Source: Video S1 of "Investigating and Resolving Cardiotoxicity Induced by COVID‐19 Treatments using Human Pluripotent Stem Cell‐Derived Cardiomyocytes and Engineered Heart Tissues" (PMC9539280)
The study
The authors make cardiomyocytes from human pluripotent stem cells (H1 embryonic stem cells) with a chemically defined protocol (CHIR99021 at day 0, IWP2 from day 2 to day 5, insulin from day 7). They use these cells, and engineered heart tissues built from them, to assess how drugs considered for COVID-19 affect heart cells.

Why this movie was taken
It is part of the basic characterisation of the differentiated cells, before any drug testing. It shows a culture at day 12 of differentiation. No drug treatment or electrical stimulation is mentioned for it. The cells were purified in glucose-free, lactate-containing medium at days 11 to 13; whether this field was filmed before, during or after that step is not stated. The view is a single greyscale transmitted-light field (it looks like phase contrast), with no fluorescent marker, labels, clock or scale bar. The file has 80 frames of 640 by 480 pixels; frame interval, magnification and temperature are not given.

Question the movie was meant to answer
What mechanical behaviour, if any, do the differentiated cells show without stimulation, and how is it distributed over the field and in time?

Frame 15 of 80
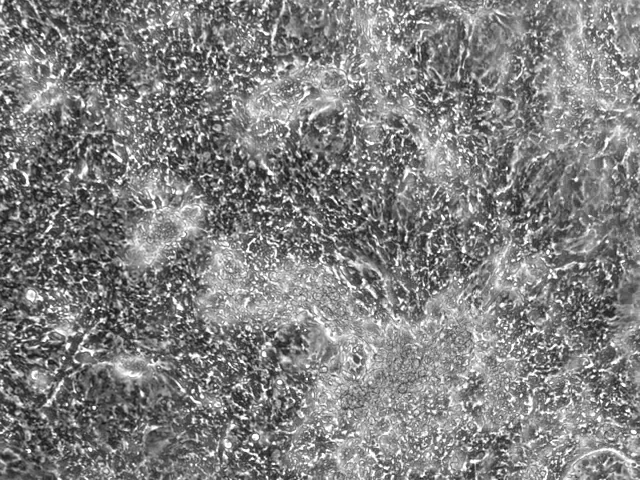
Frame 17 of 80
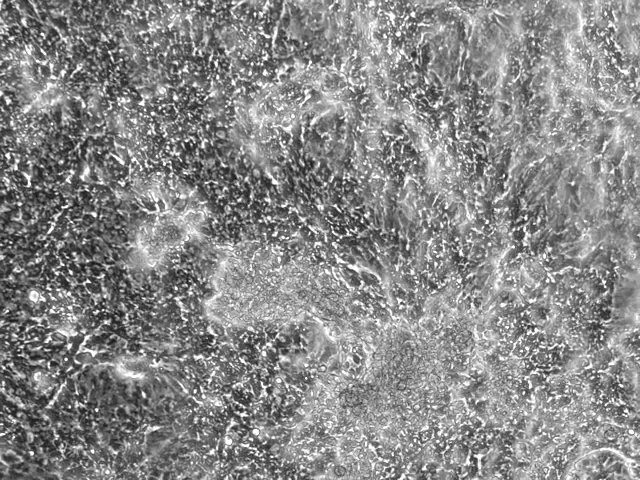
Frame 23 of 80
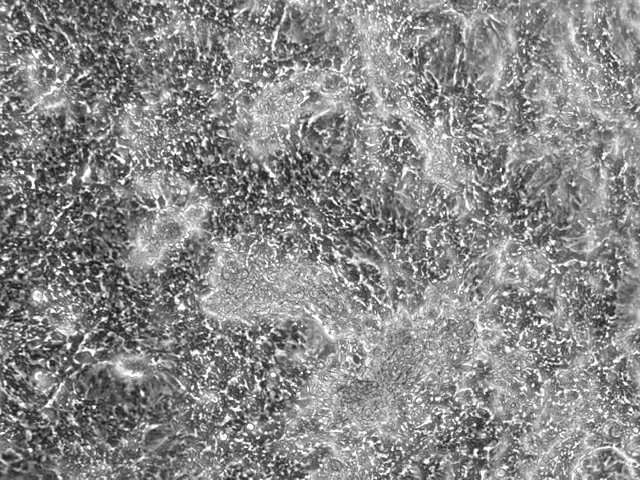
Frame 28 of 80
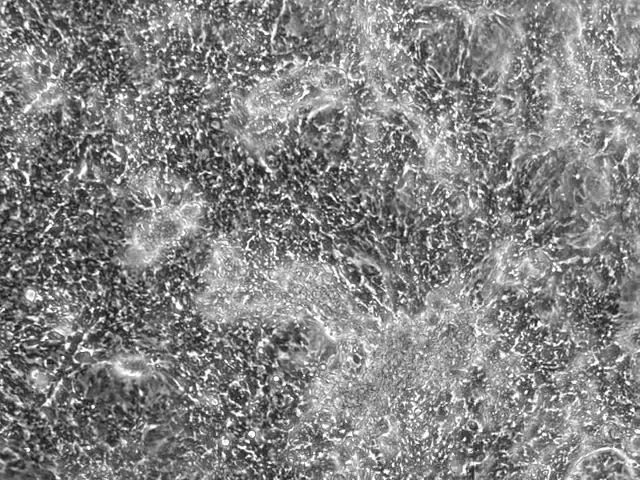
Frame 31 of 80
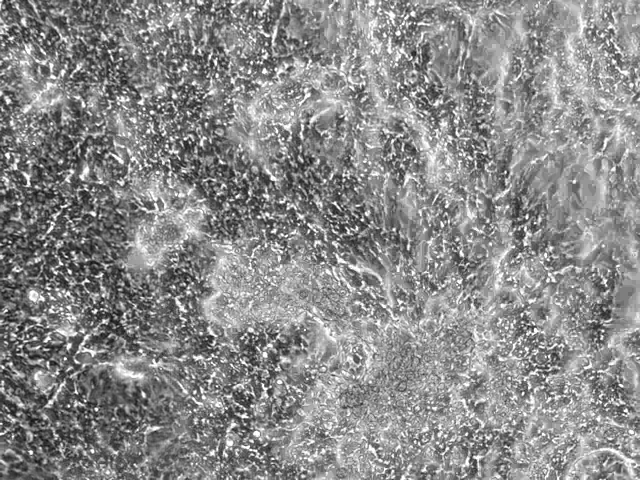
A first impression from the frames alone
Shortening crosses the sheet in a fixed order and takes nearly half of each cycle. Seen: shortening is fastest below and right of the notch near frames 15, 29, 44, 59 and 73. The central patch follows one or two frames later, the upper-right patch after about three, the upper arc and left edge after about four, and the upper left after six to seven. The period is about 14.6 frames, and the order repeats in every fully seen beat. Knowledge: electrical spread through a well-coupled myocyte sheet usually takes a small part of the beat interval over a microscope field. Inference: the field may be large or the beat fast, conduction may be slow in young, poorly coupled cells, or local differences in calcium release, stiffness and adhesion may delay the mechanical response. A wave partly carried by mechanical pull is also possible. The lag does not simply fade with distance, which argues against passive drag alone.

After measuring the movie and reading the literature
Slow contraction wave crosses young heart-cell sheet
In one filmed sheet of 12-day-old human stem-cell-derived heart cells beating on its own, each of the four fully seen beats crosses the view as a wave so slow that the crossing takes half or more of the time between beats; what carries the wave was not tested.

The wave is real, but only its mechanics were filmed: there is no voltage, no calcium, no scale and no clock. The cause is therefore untested, and everything below concerns one field of one culture.

Shortening starts low in the field, right of centre, and passes the notch, the central patch, the upper right, then the left edge and upper arc almost together, and last the upper left. This order holds in 4 of 4 fully seen beats. It is measured as area strain, which rigid shaking cannot produce; a synthetic sheet contracting all at once, with shake and noise, gave one strain mode of 99.8%, while the movie gives two of 42% and 39%, the mark of a travelling wave. Timing follows distance in 4 of 4 beats, and again in 4 of 4 when the motion is recomputed from another reference frame (Spearman 0.85-0.94).

From the notch to the upper left takes half a cycle, as the first reader said. From the earliest tissue to the far upper left takes about 0.58 of a cycle. A relaxation front follows a median 8.5 frames behind, near and far alike.

Three results limit the reading. Strain halves with distance from the source. Many sites depart from a simple front: with all points counted it explains 56-79% of the variance. And the curve of the front, hence the place of the source, changes with the reference frame (all). The first reader's remark that lag does not fade with distance needs rewording: lag grows with distance, and amplitude does fade, so amplitude cannot be used against drag. The two modes and the equal delay of relaxation can.

The likeliest cause is slow spread of excitation through young, weakly coupled cells. Stretch-triggered relay and local differences in calcium release remain open. If a pixel is 1-4 micrometres, an assumption, one wavelength is about 1-4 mm, far below sheets reported at 35 mm/s at day 18 or 21-27 mm/s without the main sodium channel. A cool stage could contribute.

There is no field-wide rest between beats, as in rings with circulating waves. A circuit outside the view is possible; none was seen inside it.

In the text passages and figures checked, the paper reports only spontaneous contraction. Slow waves in immature sheets are known; what is left is a day-12 case that looks unusually slow. The test: recover scale and frame interval, film the whole well at a known temperature, and image calcium with and without a contraction blocker.

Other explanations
1. Passive drag by one contracting region: about 7% for the sheet-wide order. For: strain falls with distance. Against: two quadrature modes; a relaxation front with the same delay at near and far sites. May explain the upper-right corner. Not simulated.
2. Synchronous excitation with site-to-site delays in calcium release or stiffness: about 10%. For: PMC7511828 shows contraction order can depart from electrical order; outliers in a check. Against: delays would have to line up with distance in every beat.
3. Stretch-triggered relay of contraction: about 11%. Cannot be separated here; needs calcium imaging with contraction blocked.
4. Rotor in the field: under 5%. Light smoothing gave 14 phase singularities, 7 of each sign, none isolated; heavy smoothing 4, in opposite pairs. One pair persists in the upper right beside the out-of-step corner, so a small block there is not excluded. A circuit outside the field feeding the wave: about 25%, nested in the best explanation. For: strict period, no field-wide rest. Against: nothing seen of it; a focal pacemaker fits as well.
5. Artefact (shake, splice, flow reference): under 2%. Synthetic shake control, smooth lags, second reference frame.

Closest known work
Nearest: PMC5339708 (passages read): human ES-derived monolayers, fronts from pacemaking cells that may lie outside the array, 35 mm/s at day 18 rising to 120 mm/s at day 28. Same: focal, immature, slow. Differs: electrical, later days, faster. Left as new: a contraction wave at day 12 whose crossing takes half or more of a cycle.
PMC13628578 (passages read): slow travelling wave, 1.4 cm/s, in one iPSC chip beside near-synchronous chips.
PMC7511828 (passages read): phase-contrast motion vectors with field potentials; contraction starts at multiple sites, unlike here.
PMC8387439 (passages read): NaV1.5 knockout slows conduction to 2-3 cm/s.
PMC7070090 (passages read): circulating waves in iPSC rings, no long rest, about 2 cm/s. PMC10850789 (passages read): the 2D version.
PMC6004038 (passages read): small-scale re-entry in slow HL1-6 sheets.
PMC5059139 (passages read): propagating calcium waves in mouse crescent and day 7-8 ES-derived bodies.
PMC4452796 (passages read): spontaneous re-entry in rat monolayers.
PMC7210299 (passages read): wavefronts in differentiating iPSC sheets.

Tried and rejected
Withdrawn after the recheck: "amplitude does not fade" (it halves with distance), and a well-located circular front (curvature and centre depend on the flow reference). Rejected: rigid shake, splices, dependence of the order on one reference frame, rotor in the field. Scale from texture: no clear peak. Upper-right corner as late arrival or block: undecided.

